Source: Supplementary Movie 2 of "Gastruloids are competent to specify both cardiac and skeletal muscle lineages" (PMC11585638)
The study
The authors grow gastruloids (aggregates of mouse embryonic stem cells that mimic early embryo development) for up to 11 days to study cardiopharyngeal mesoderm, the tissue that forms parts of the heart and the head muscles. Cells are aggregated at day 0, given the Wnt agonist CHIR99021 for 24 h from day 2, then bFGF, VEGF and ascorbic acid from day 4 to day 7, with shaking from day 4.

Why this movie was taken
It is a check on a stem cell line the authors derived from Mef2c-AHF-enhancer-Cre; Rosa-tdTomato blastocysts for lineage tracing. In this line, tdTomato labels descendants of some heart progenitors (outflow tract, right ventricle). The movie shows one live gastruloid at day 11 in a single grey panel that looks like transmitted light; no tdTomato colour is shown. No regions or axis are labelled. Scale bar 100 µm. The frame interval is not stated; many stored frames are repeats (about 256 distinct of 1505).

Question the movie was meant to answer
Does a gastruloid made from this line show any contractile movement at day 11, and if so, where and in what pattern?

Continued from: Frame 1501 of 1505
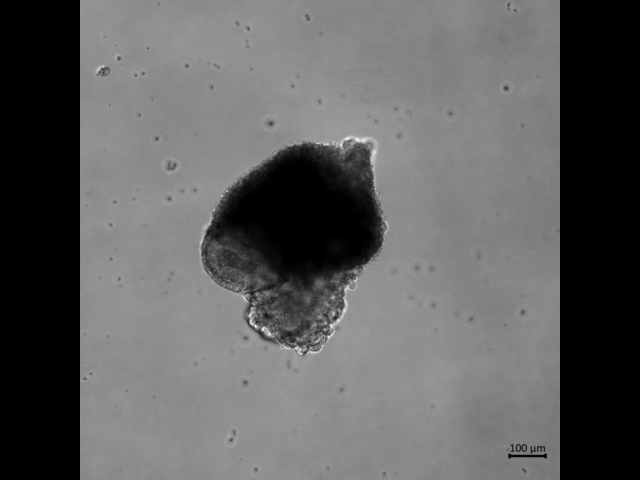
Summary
By day 11 this gastruloid has formed a thick, opaque body with a smooth lobe, a rough cellular lobe and a translucent tip, and the rough lobe and its junction with the body beat repeatedly. At least 28 pulls occur, starting near frame 40. In a typical pull the rough lobe's edge moves about 4 µm away from the body within one or two distinct images, the inner end of the crease fades, and everything returns within a few images. Pulls are regular at first (60–66 stored frames apart, about ten to eleven distinct images), then faster (usually 42–48). One beat appears to be skipped between 901 and 997. From 1045 to 1243 the timing is irregular, with the lobe held displaced at about 1063–1099 and 1213–1243, before regular beats return from 1297. The tissue is displaced in about a quarter of frames. The slight shifts around 601 are the end of a relaxation; those around 609 and 1029–1033 are about 1 µm and look like passive rocking.

Fast, reversible movement at one fixed place fits excitation, calcium entry and sarcomere shortening, followed by calcium removal and elastic recoil. Calcium, voltage and sarcomeres were not imaged.

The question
Yes, this gastruloid shows contractile movement. It is strongest in the rough lobe and at its junction with the thick body, where displacement reaches 4–5 µm; the tip and the far flank move 1–2 µm the opposite way, and the smooth lobe about 1 µm with a slight delay, probably dragged. A speck beside the gastruloid stays fixed, so field drift does not explain it. The pattern is spontaneous and largely rhythmic, with a skipped beat and a stretch of prolonged pulls. The companion movie of another stem cell line at day 11 also shows repeated jerks of a translucent, rough-edged lobe beside a dark body. The force source cannot be placed exactly, and movement deep in the opaque body could be missed. The real rate is unknown because the frame interval is not stated. Neither cardiac identity nor Mef2c-AHF descent is shown.

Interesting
First, the rough lobe and the tip move apart during each pull, so the outline lengthens slightly. Contracting tissue might squeeze a hidden fluid space, shorten along the viewing direction, or tilt the lobe. Confidence in the movement is high and in its cause low. Light-sheet imaging with a calcium reporter, then troponin T staining of the same sample, would test this.

Second, the lobe is held displaced for two to three times the usual duration in the irregular stretch. Extra excitations, slow calcium clearance or several foci out of step could explain it; skeletal muscle, which fuses twitches readily, is also possible, and cultured skeletal muscle can contract spontaneously (PMC9745484). Confidence in the event is high and in its cause low. Fast voltage and calcium imaging, with cardiac and skeletal markers and tdTomato, would separate these.

Third, beats become closer together from about frame 430 without becoming stronger. The earliest mouse heart beats also speed up, from about 30 to 60 per minute, but over hours (PMC5059139), so here a change in temperature or pacemaker site is more likely than maturation. Confidence is low. Timed imaging at controlled temperature with HCN blockade would test it.

